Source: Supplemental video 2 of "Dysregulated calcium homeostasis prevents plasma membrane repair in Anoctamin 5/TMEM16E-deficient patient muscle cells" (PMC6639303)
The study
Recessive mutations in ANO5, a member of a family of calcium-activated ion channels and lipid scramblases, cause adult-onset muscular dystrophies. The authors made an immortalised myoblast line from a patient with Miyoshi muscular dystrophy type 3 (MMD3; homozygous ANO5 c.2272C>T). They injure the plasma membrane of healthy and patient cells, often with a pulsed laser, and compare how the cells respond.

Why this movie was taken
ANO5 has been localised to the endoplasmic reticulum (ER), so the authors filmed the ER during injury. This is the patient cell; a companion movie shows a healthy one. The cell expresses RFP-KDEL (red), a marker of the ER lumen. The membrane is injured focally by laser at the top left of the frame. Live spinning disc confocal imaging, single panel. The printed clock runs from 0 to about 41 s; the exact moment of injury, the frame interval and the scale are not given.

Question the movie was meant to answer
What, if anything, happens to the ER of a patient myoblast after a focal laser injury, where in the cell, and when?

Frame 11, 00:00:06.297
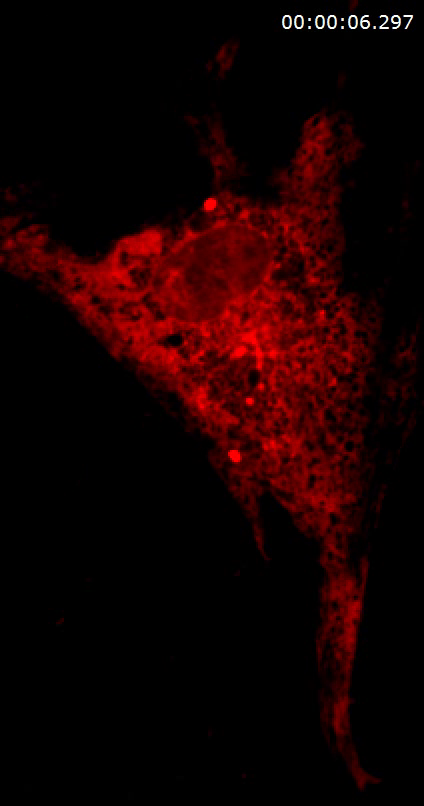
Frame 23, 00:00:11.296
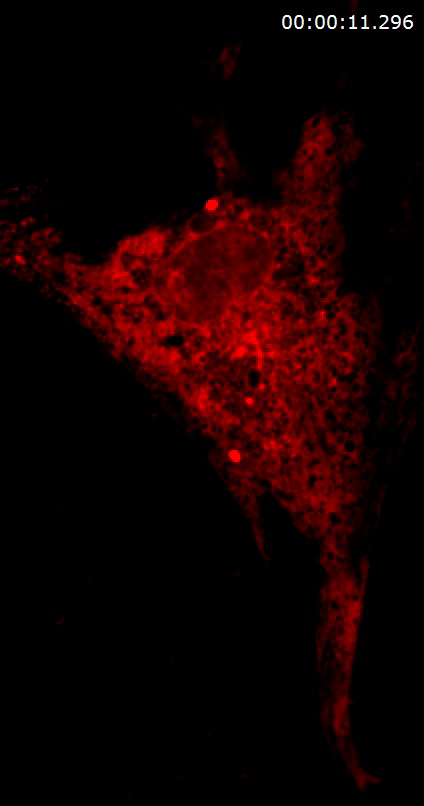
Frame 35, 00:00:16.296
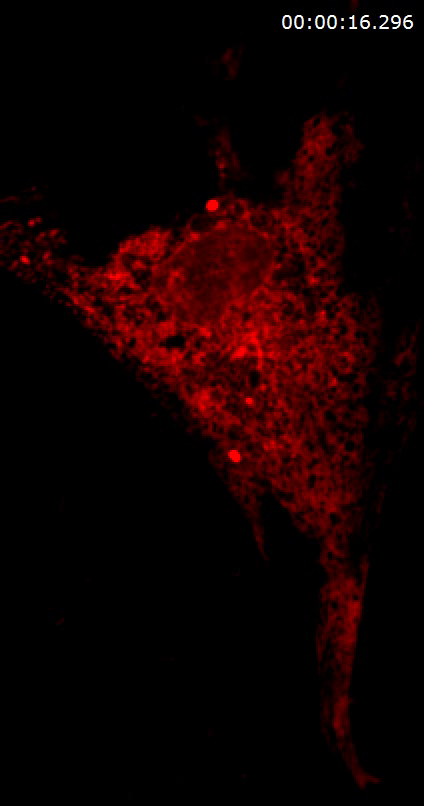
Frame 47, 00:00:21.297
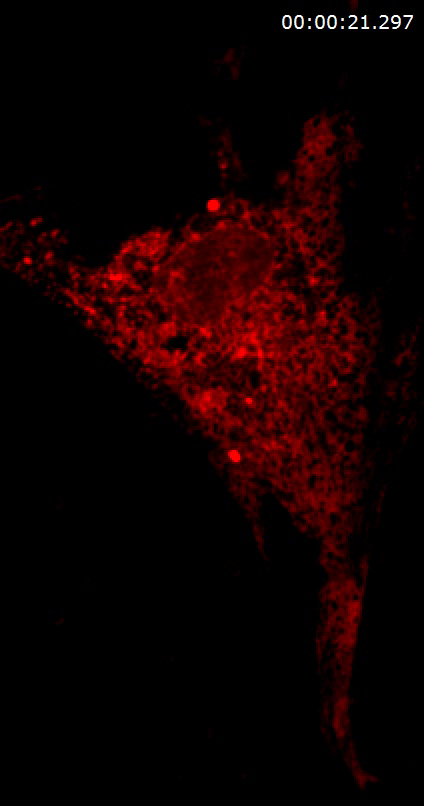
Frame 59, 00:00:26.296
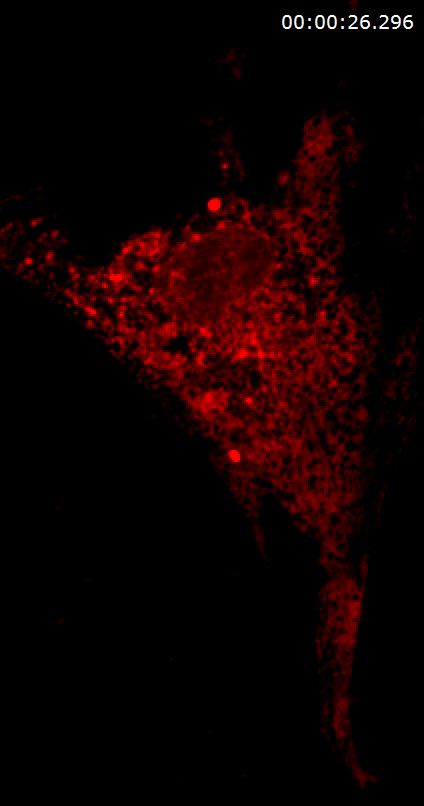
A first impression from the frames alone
ER breakup crosses the cell as a slow front that does not visibly slow with distance. Seen: the RFP-KDEL mesh turns into short pieces in the arm by about 11 s, beside the wound side of the nucleus by 16-21 s, on its far side by about 26 s and at the far margin by 36-41 s. Known: a front set by simple diffusion from a point should slow as it moves away. Inference: the steady advance would better fit a self-sustaining process, such as each failing ER region releasing its calcium and triggering the next, or a continuing leak combined with saturating buffers. The arrival times are judged by eye and no scale is given, so linear and square-root advance are not yet separated.

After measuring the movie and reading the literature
Spreading ER breakup weakens with distance in one cell
In one filmed patient muscle cell, the internal membrane network breaks up progressively after a laser wound at one end, reaching the far side within about 35 seconds, but the change becomes slower and more smeared with distance, so a self-sustaining wave is not shown and a graded response to a lasting insult fits somewhat better.

Limits first: this is one patient cell and one healthy cell, with no calcium signal, scale or uninjured patient control. The nucleus gains texture as much as the far body does, and after dividing by that gain nothing beyond about 210 px stands out. The far timings are therefore probable rather than secure.

When the arm of this ANO5-deficient myoblast is wounded, between 4.0 and 6.3 s, its ER mesh falls into pieces. Contrast rises within one image beside the wound and by about 9-13 s at 110-190 px; the part within about 150 px survives even the nuclear correction. The far body follows at about 21-28 s, and separate pieces are visible in the far flank and tail by 36-41 s. Modelled bleaching with a clipped black level explains only a small part.

The reader judged that the advance does not slow. At a fixed threshold that is roughly right: arrival goes mostly as distance to the power 0.8-1.3, and a square law fits worse at most settings. The step to a self-sustaining process is not supported. The steepest rate falls from 0.38 to about 0.05 per second and the lag between thresholds grows about sevenfold. Over the whole body, one time course stretched with distance fits better than one delayed (0.91 against 2.09 s). Against my reading, the two models tie near the wound, and delay is slightly better at 250-430 px. I also withdraw my claim that the tail tip breaks before the neck: it leads the mid tail, but neck tiles are mixed. A thin upper process does go well before thick body at similar distance, but brightness and edge distance predict timing only weakly.

In the healthy cell the front slows and stalls at the neck of the injured process. The paper shows slow calcium clearance in patient cells, and BAPTA-AM reduces both calcium load and ER fragmentation while restoring repair. I favour a graded, lagging response to lasting calcium exposure (inference, about 55%); swelling through an open wound is not excluded.

The source already states that fragmentation spreads from the injury and scores its final extent. Gradual ER fission is also known in neurons. What remains new is the timing in this one cell. Decisive tests would be calcium and ER filmed together in several patient cells, ER calcium release blocked, and an uninjured patient cell under the same exposure.

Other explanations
(a) Self-sustaining ER-to-ER relay (the reader's view), about 0.12. For: near-linear threshold times; shift slightly better than stretch at 250-430 px. Against: steepest rate falls several-fold and lag between thresholds grows; the healthy front stalls, though ANO5 loss could change excitability. In neurons ER calcium release did not cause fission and fission persisted after thapsigargin; different cell type.
(b) Swelling or ion and water entry through an unsealed wound, about 0.15. For: late, cell-wide rise. Against: BAPTA lowers fragmentation, but BAPTA also restores sealing (Fig. 6g-i), so this is not excluded.
(c) Bleaching, haze loss or focus change as the main source of the far-half signal, about 0.18. For: distal intensity falls to 0.61 with 0.57 predicted by the pre-injury rate; nuclear texture rises x2.3 and far bins do not exceed it; tail-edge gradient over mean rises 0.40 to 0.60. Against: modelled bleaching is too small and discrete pieces are seen. The healthy movie hardly bleaches, so it is no matched control. It cannot explain the near half.
(d) Starts everywhere at once, differing only in rate: a partial fit. First departure is later far away, but the far timing carries the doubt in (c).

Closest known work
Nearest opened: PMC6639303 (source): same movie, spread and calcium cause stated; final extent only. Left as new: the time-distance measurement and the fall in rate in this one cell.
PMC2668765 (Kucharz 2009, opened in passages): neuronal ER fission after glutamate, usually near simultaneous, in some cells a gradual distal-to-proximal wave; ionomycin also causes it; persists after thapsigargin. Same: calcium-linked breakup with spatial order. Differs: bath stimulus, neurons, minutes, no wound, no distance-time law.
PMC8090859 (opened in passages): failure of ER calcium uptake after injury in ANO5-deficient cells; nothing on the speed of ER breakup in the passage returned.
PMC6876568 and PMC6045568: abstract openings only.

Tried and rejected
Constant-profile wave over the whole body: shift 2.09 s against stretch 0.91 s, but not rejected within 250-430 px (0.84 against 0.98 s). Arrival as d squared: worse at most settings; nearly tied near the wound at x1.1 (0.40 against 0.43 s). Bleaching with clipped offset alone: too small. Shot noise: shared-structure texture still rises. Tail tip before neck: dropped after finer tiles gave mixed neck times. Nuclear gain as a global correction: removes all far excess; reported as a limit, not adopted, because ER above or below the nucleus may contribute. Correlation with the pre-injury pattern as a clock: dropped because the arm moves about 12 px and near body 6 px. Brightness and edge distance as predictors: weak. Searches found no measured speed of ER breakup from a wound.

